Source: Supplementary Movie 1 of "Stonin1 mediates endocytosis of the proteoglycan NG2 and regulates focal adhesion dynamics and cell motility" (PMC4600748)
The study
The authors made mice lacking Stonin1, a protein that resembles adaptors for endocytosis and whose function was unknown. They derived embryonic fibroblasts (MEFs) from these mice and compared them with wild-type cells to learn what Stonin1 does, including at focal adhesions, the contact sites between cell and matrix.

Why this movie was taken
To follow Stonin1 and focal adhesions together in a living cell. A Stonin1-knockout MEF expresses Stonin1-tdTomato and the focal adhesion marker Paxillin-GFP, filmed by TIRF, which shows only fluorescence close to the glass. Three panels show the same region: left, merge (Paxillin green, Stonin1 red); middle, Stonin1 alone in grey ("Stn1"); right, Paxillin alone in grey ("Pax"). The Stonin1 channel was corrected for bleaching, which artificially raises the background outside the cell. The related figure legend gives 20 s between images over 60 min; this file has 160 frames and no clock, so its exact time span is uncertain. Scale bar 5 µm.

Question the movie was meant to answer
How, if at all, does the Stonin1 signal relate in place and time to the behaviour of paxillin-marked focal adhesions?

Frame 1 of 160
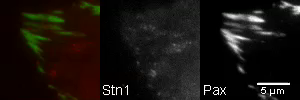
This fibroblast grips the matrix through focal adhesions, where clustered integrins are linked by paxillin, talin and other adaptors to contractile actin bundles. Such adhesions normally assemble near the edge, mature and elongate under myosin tension, then slide or come apart, and in other work endocytosis of integrins contributes to that disassembly. Stonin1 resembles endocytic adaptors, which select membrane cargo for clathrin-coated pits, so the experiment asks whether it gathers at adhesions and, if so, at which stage of their life. Because the cell lacks its own Stonin1, the tdTomato-tagged protein is its only source.

At the start the cell is firmly anchored at a corner of its margin. Paxillin fills elongated plaques several micrometres long, fanning inward from the edge, a shape typical of mature adhesions under tension. Stonin1 instead forms faint puncta and loose clusters at the basal membrane, as expected if it sits in small endocytic structures, though no coat marker is present to show this. The brightest plaques carry little Stonin1; puncta lie further inward, near the lower margin, and around the dim paxillin streaks between the two strong groups. Those dim adhesions could be either growing or dissolving, which one frame cannot tell.

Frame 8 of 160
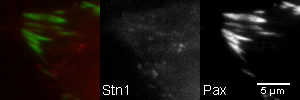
The cell is giving up its small, weak contacts along the lower margin while its large plaques hold. The little adhesion below the main fan slides inward by just over a micrometre, stretches into a thin streak and loses much of its paxillin, and the next contact further down disappears. This looks like retraction, with actomyosin probably pulling the contacts inward faster than new paxillin is recruited. The large plaques keep most of their paxillin, and the uppermost one lengthens slightly at its inner end, consistent with sustained tension.

Stonin1 stays on the ground that paxillin leaves. One punctum sits at the sliding adhesion's outer end from the start and remains there as the paxillin moves away, and a short Stonin1 streak at the lowest contact outlasts it but is already fading. A brighter cluster lies further inward, and the adhesion's inner tip has just reached it. None of this yet shows Stonin1 increasing as paxillin is lost. The inner Stonin1 cluster also persists without bright paxillin. The dim streaks between the strong groups lose about a quarter of their paxillin, so they are probably dissolving.

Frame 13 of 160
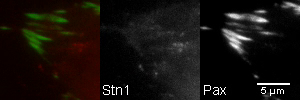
The cell is building a new adhesion ahead of its old corner while the lower margin keeps letting go. A paxillin spot barely detectable before brightens and elongates over a few frames, a few micrometres outside the plaque fan. A faint, smooth Stonin1 haze reaches toward it from the corner, probably soluble protein filling a narrow protrusion whose tip has gripped the matrix. No distinct Stonin1 puncta mark this young contact, so paxillin recruitment here does not visibly need local Stonin1 clustering.

The sliding contact condenses into a compact spot, now more than two micrometres from where it began. Behind it, the Stonin1 punctum at its vacated outer end brightens by about a third once the paxillin has gone, a first sign of Stonin1 gathering where an adhesion has left. Ahead of it, the Stonin1 cluster loses over a third of its signal as paxillin slides onto it. Stonin1 thus rises behind a departing contact and falls where one arrives, although this is a single adhesion and puncta flicker. The uppermost plaque shifts inward by less than half a micrometre, outer end included, suggesting slow sliding. The inner Stonin1 cluster spreads into a looser group, still without bright paxillin.

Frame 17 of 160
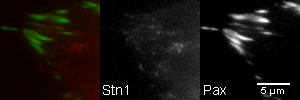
The cell is shifting its grip from the old corner to the new contact ahead of it. That young adhesion roughly doubles in length, extending a second segment back toward the corner, the direction in which actomyosin pulls. Just behind it, the mature plaques weaken at their outer ends: the upper plaque's outer tip dims and retreats by about half a micrometre while its inner end stays bright and barely advances, and the uppermost fan plaque likewise fades in its outer half. The lowest fan plaque also loses paxillin. This looks like the start of disassembly from the outer end, perhaps because the new contact takes over some load.

Stonin1 now appears as more distinct puncta across the corner, among the dim streaks and near the fading outer ends, where haze dominated before. They stay faint and vary from frame to frame, so recruitment to weakening adhesions is only suggested. The young adhesion still lacks clear puncta, and the inner cluster persists without bright paxillin.

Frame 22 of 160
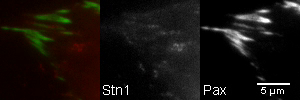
The young adhesion has linked up with the old corner: its paxillin extends inward until it runs without a visible gap into the uppermost fan plaque, which brightens as they join. The two probably now share one actin bundle, which would pull along a single line, though actin is not labelled. The plaques off that line weaken. The lower fan loses paxillin and frays into thinner strands, and the upper plaque's outer end retreats by about three-quarters of a micrometre while its bright inner end advances only slightly, so it is shortening more than sliding. Down the margin, the small contacts creep inward by about half a micrometre.

Stonin1 puncta persist between the strong groups, along the dim streaks, and beside the outer end of the lower sliding contact. The punctum at that contact's first position dims slowly but stays put, now over three micrometres behind it at the edge of the retreating cell, perhaps on a retraction fibre. In C2C12 cells, Stonin1 replaces paxillin at the outer ends of sliding adhesions while the αVβ5 integrin scaffold remains (PMC10920918); integrin is not labelled here. The puncta near the fan's fading outer ends blur back into haze, so Stonin1 does not rise with each loss.

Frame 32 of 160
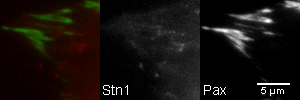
The cell is rebuilding its grip at the front of the corner while the weak contact behind it trades paxillin for Stonin1. The young adhesion thickens, paxillin strengthens at its junction with the fan and along the fan's uppermost plaque, and the lower strands dim and separate into fine filaments. The upper plaque also reverses course: a thin paxillin tip grows outward by about three-quarters of a micrometre as its body dims. Its earlier retreat was therefore not the start of steady disassembly. Renewed protrusion probably lies behind both changes.

Between the strong groups, the inner weak streak loses paxillin from its outer end, and Stonin1 rises there by about half above its surroundings over roughly three minutes. Flicker rides on this rise. In C2C12 cells, adhesions that lose paxillin and gain Stonin1 keep their αVβ5 integrin (PMC10920918), so this contact may be changing type while its integrins stay. Meanwhile the inner cluster dims and loosens.

Along the lower margin the small contacts dwindle to faint streaks. Two compact Stonin1 puncta remain behind them without brightening, the outer one at the cell's extreme edge. Stonin1 does not visibly cluster at the growing tips.

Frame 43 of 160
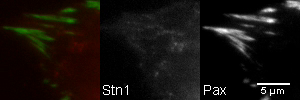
The cell is gripping the matrix anew along the lower margin it had been releasing. Several small paxillin contacts appear one after another, suggesting that this edge has protruded again. One forms where the lowest contact stood at the start, and one on the site of the outer Stonin1 punctum, which loses over a third of its signal as paxillin arrives. In C2C12 cells, a margin that respreads over a retraction fibre can load paxillin onto integrins already there (PMC10920918), and reuse of an old site would fit here. The other punctum stays inward of the new contacts, so none gains a Stonin1 cluster as it forms.

At the corner, the upper plaque condenses: its forked side and the bridge to the small neighbouring plaque lose paxillin, leaving one straight band that lengthens by about half a micrometre at its inner end, probably aligned with the main line of tension. Between the strong groups, the outer streak's faint inner half disappears and the inner streak keeps thinning. Stonin1 puncta flare where the two meet, midway through the interval, then fall back without losing the earlier gain. The inner cluster and the surrounding cell do not brighten with them, so this is local recruitment more than a focus change.

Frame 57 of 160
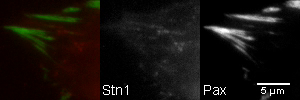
The cell is concentrating its grip in the large plaques as its small contacts fail. The upper plaque extends inward by about half a micrometre with its outer end almost fixed, and the fan brightens at its outer junction while a fine strand reaches further into the cell, perhaps templated along actin bundles. At the lower margin, the new contacts prove weak: the lowest nearly vanishes, and another shifts along the margin by over half a micrometre until it meets its neighbour.

Between the strong groups, both weak contacts lose paxillin gradually. Along the inner one, paxillin halves while Stonin1 continues to gather, tightening into brighter puncta at the outer end, which emptied first. Along the outer streak the gain is smaller, but a thin Stonin1 line now runs through it toward the corner, with puncta at its vacated inner end. Stonin1 therefore builds up as paxillin leaves, from the ends that empty first, and outlasts it. The inner cluster flares on its own for a few frames without bright paxillin, and the lower Stonin1 puncta flicker and weaken, so Stonin1 also changes without any paxillin loss beside it. Causation remains untested.

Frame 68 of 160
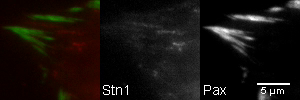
The cell finishes dissolving the weak contacts between its strong plaque groups, and Stonin1 takes their place. The inner streak's last paxillin falls to background about midway through the interval and the outer streak's a few frames later. As the inner contact's last half empties, Stonin1 there rises by about half above its surroundings, completing an almost continuous line along the whole site. A fainter Stonin1 line also strengthens through the outer streak's site. This order suggests that Stonin1 joins as paxillin departs and stays afterward, either retrieving integrins left in the membrane or marking integrins that still hold the matrix without paxillin; neither integrins nor endocytosis are visible. The inner cluster also sharpens into a short streak and may mark an older adhesion site.

Elsewhere, the upper plaque gathers paxillin in its middle while its outer end stays put, and its small neighbour shrinks inward. The fan's longest inner strand recedes, undoing its recent growth. At the lowest visible margin a contact nearly doubles its paxillin, while the Stonin1 puncta on its inner flank persist, so growth of an adhesion does not clear Stonin1 from its neighbourhood.

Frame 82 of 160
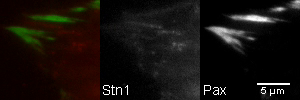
The cell is concentrating adhesion in its upper plaque while the fan and the lower margin let go. The upper plaque gains paxillin and thickens through its middle and inner half, its inner tip advances by a few tenths of a micrometre, and the lower prong of its forked outer end disappears. The fan dims overall: its lowest strands fade and partly blur together, and its outer tip draws in by about half a micrometre before mostly recovering. Load may be shifting between the two, though force is not measured.

At the lower margin, the small contacts disappear over the second half of the interval. The lowest one loses more than half of its paxillin too, so its enlargement was temporary.

Stonin1 still lines both vacated sites between the strong groups. The inner line is strongest early in the interval, then eases slightly, and the outer line stays continuous. Paxillin does not return to either, so Stonin1 now marks a settled, paxillin-free structure. Small puncta also appear near the fan's fading lower strands and persist around the vanished lower contacts. They fit Stonin1's link with dissolving adhesions, but are too faint and intermittent to establish recruitment.

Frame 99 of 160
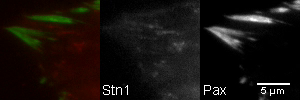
The cell is trying once more to anchor its lower margin while the fan keeps thinning. A paxillin spot becomes visible there about a third of the way through the interval, brightens quickly and then holds steady, near where a brief contact failed earlier; a fainter spot forms about two micrometres above it, on the site used by contacts before. This probably follows renewed protrusion and integrin clustering. The brightest Stonin1 punctum nearby stays about two micrometres inward, so this adhesion grows without clear Stonin1 clustering. The faint upper spot lies beside weak Stonin1 that was already there.

At the lowest visible margin, Stonin1 puncta brighten by about half just as the contact there reaches its paxillin minimum, then persist beside it as some paxillin returns, another rise of Stonin1 at a weakening adhesion.

Paxillin drains gradually from the fan's upper branch and its separate inner strand, and the lower branch shortens at its inner tail. The upper plaque keeps its total paxillin but spreads it more evenly, its brightest part dimming, and its small neighbour enlarges. Between the strong groups, Stonin1's lines and the inner cluster flicker but persist: Stonin1 can linger long after paxillin has gone.

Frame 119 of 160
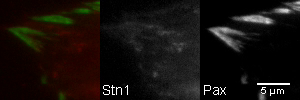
The cell is starting to withdraw its corner. The upper plaque's outer end holds until the last few frames, then loses about a micrometre of paxillin, while its broad inner end stays put. The fan's tip draws in by roughly half a micrometre just before. Such a late, quick loss suggests that the outermost links failed under tension, probably as the edge retracted. The plaque's small neighbour lengthens a little without brightening. In the fan, the separate inner strand first thins into a filament, then nearly disappears, and the lower branch frays at its inner end.

Stonin1 becomes clearer beside that fraying end, on ground the branch's inner tail has largely vacated. It rises modestly, is strongest around the middle of the interval and eases slightly by the end. Nearby membrane brightens a little too, so this is only a weak case of Stonin1 gathering where a large adhesion is shrinking.

The recent lower-margin contact stretches and dims somewhat with little net movement, and its faint companions vanish. The nearest bright Stonin1 punctum stays well inward. Between the strong groups, the Stonin1 lines hold while the inner cluster dims slightly.

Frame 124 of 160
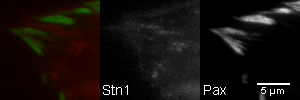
The corner's retraction is spreading: its large plaques are losing their outer paxillin while their inner ends hold or advance. The upper plaque's outer end draws in by about another half micrometre and narrows to a faint tip. In the fan, the outer junction dims steadily, so the two branches partly separate, while the lower branch's inner end brightens, splays into strands and advances slightly. Inward sliding under actomyosin pull, with paxillin rebinding at the inner ends, would explain this better than uniform disassembly.

Stonin1 puncta beside that fraying end fade into haze over the first few frames, as paxillin advances onto the ground they occupied. This resembles the sliding contact early on, where Stonin1 also fell as paxillin arrived. The vacated outer ends of the large plaques show haze but no distinct puncta.

The small lower-margin contact fades to a faint remnant. A small Stonin1 cluster becomes clearer midway beside the existing punctum, but over a micrometre inward, so it cannot be tied to this loss. The Stonin1 line between the strong groups becomes more continuous, still without bright paxillin.

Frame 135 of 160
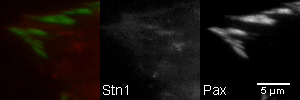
The corner has stopped retracting and is gripping forward again, so the withdrawal described earlier was only a brief episode. The upper plaque extends a faint paxillin tip about a micrometre outward. The fan's outer end, which dims at first, then regains paxillin and ends brighter, slightly further out. Renewed protrusion, with integrins engaging fresh matrix, probably explains both.

Within the fan, the upper branch condenses into a compact plaque. The lower branch creeps inward by over half a micrometre, stays frayed and loses paxillin late, after its earlier inner-end gain. Load may be shifting between them. The upper plaque's small neighbour lengthens outward.

At the lower margin, the last trace of the small contact vanishes early. Stonin1's neighbouring cluster there fades, and its punctum weakens, so this loss draws no build-up. A single Stonin1 punctum appears between the fan's branches but is gone within about three frames, too brief to count as recruitment. Between the strong groups, both Stonin1 lines and the inner cluster persist almost unchanged without bright paxillin, even while the plaques on either side retract and regrow.

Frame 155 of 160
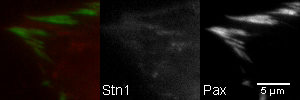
The cell is moving its grip toward the front of the corner and anchoring its lower margin yet again. Paxillin builds up at the fan's outer end, which brightens steadily, while the upper branch dims, losing the compact form noted earlier. The lower branch thins into separate strands and its inner tip creeps inward by nearly a micrometre, probably sliding under actomyosin pull faster than paxillin is replaced. The upper plaque's outer tip fills in, with little change at its inner end.

At the lower margin, a paxillin contact appears early and keeps brightening, with a fainter one above it, presumably after another protrusion. Both lie close to places where contacts formed before, and the fainter one is beside weak Stonin1 that was already there. Neither visibly recruits Stonin1, and the main punctum stays nearly two micrometres inward. Old integrin sites may be reused, though nothing here reports integrin. No distinct Stonin1 cluster persists at the thinning lower branch either.

Between the strong groups, both Stonin1 lines persist, the inner one slightly weaker, and the inner cluster flickers. Stonin1 thus still lingers at a site that lost its paxillin long ago, which a role limited to triggering disassembly would not explain.

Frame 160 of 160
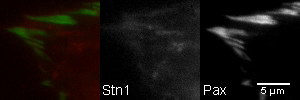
The cell barely changes its grip over these last few frames, apart from the fan, which gradually loses some paxillin while its outline stays almost fixed. The upper and lower branches dim, and the outer end, which had been brightening, slips back a little. The upper plaque keeps or slightly gains paxillin, so general bleaching is an unlikely cause. Slow paxillin loss, perhaps as load shifts between plaques, would fit. The small lower-margin contact also holds.

Stonin1 does not clearly gather at the dimming fan. It still lines the paxillin-free site between the strong groups, and the inner cluster and lower punctum persist within their usual flicker.

Across the movie, Stonin1 is sparse at bright or growing adhesions, gathers as weak contacts lose paxillin, and stays at those sites long afterward; in two small places it fell when paxillin arrived. That fits either late retrieval of integrins or a lasting, paxillin-free adhesion left behind. Many losses, including most from the large plaques, drew no Stonin1 build-up, and without an integrin or endocytic marker, or a comparison cell lacking Stonin1, this movie cannot show causation.

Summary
This fibroblast grips the matrix through integrin adhesions that probably carry actomyosin tension, and it keeps rebuilding them. Times assume 20 s per frame and are approximate. By frame 22 (7 min) a new paxillin adhesion had formed ahead of the corner and joined the old fan of plaques, while weak contacts along the lower margin slid inward and faded, leaving Stonin1 puncta behind. Between the two strong plaque groups, small paxillin streaks dissolved by about frame 65 (22 min) as Stonin1 gathered in their place. The large plaques persisted but were remodelled: the upper one thickened as the fan thinned, and both drew in at their outer ends around frames 115–127 (38–42 min). The corner gripped forward again by frame 135 (45 min). The lower margin made several new contacts (from about frames 34, 88 and 138), and most were short-lived. Stonin1 stayed mostly in small basal clusters away from bright paxillin, including an inner cluster visible throughout.

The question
Yes, at weak contacts, with limits. In place, Stonin1 is sparse at bright or growing adhesions and clearest where contacts are dissolving or gone. In time, the best case is the inner streak: Stonin1's signal above its surroundings roughly triples between frames 1 and 70 as paxillin falls to background, starting at the end that empties first. The outer streak behaves similarly but more weakly, a punctum brightens by a third where the first sliding contact has left (frames 8–12), and Stonin1 flares as the lowest contact reaches its paxillin minimum (frames 82–88). Conversely, Stonin1 falls where a contact slides onto it (frames 8–15) or forms on it (frames 36–43). However, most paxillin losses from the large plaques drew no build-up, the inner cluster had no bright paxillin even at frame 1, and puncta flicker. The movie cannot show whether Stonin1 drives disassembly.

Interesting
First, Stonin1 stays at the vacated site for about 95 frames (32 min), far longer than clathrin pits (about 1 min) or plaques (4–5 min) in Swiss 3T3 fibroblasts (PMC2731173). In C2C12 cells, adhesions lose paxillin and gain Stonin1 while their αVβ5 integrin stays, and large Stonin1 networks mostly lack clathrin (PMC10920918). A change of adhesion type may therefore explain this better than endocytosis. The build-up and persistence are fairly sure, their nature is not. Imaging β5 integrin and clathrin, with FRAP of Stonin1, would separate the two.

Second, the lower margin repeatedly forms contacts at nearly the same places, at least one of them beside lingering Stonin1. The edge may be respreading over integrins it left behind, as reported in C2C12 cells (PMC10920918), or the matrix may be favourable there. The recurrence is clear, its cause a guess. Membrane and integrin labels on patterned vitronectin would test it.

Third, the upper plaque enlarges while the fan thins (frames 68–90), and outer ends recover after withdrawal (frames 124–135). Neighbouring plaques may share load. I am moderately sure of the pattern, not of the mechanism. Traction force microscopy with laser cutting of single actin bundles would test it.

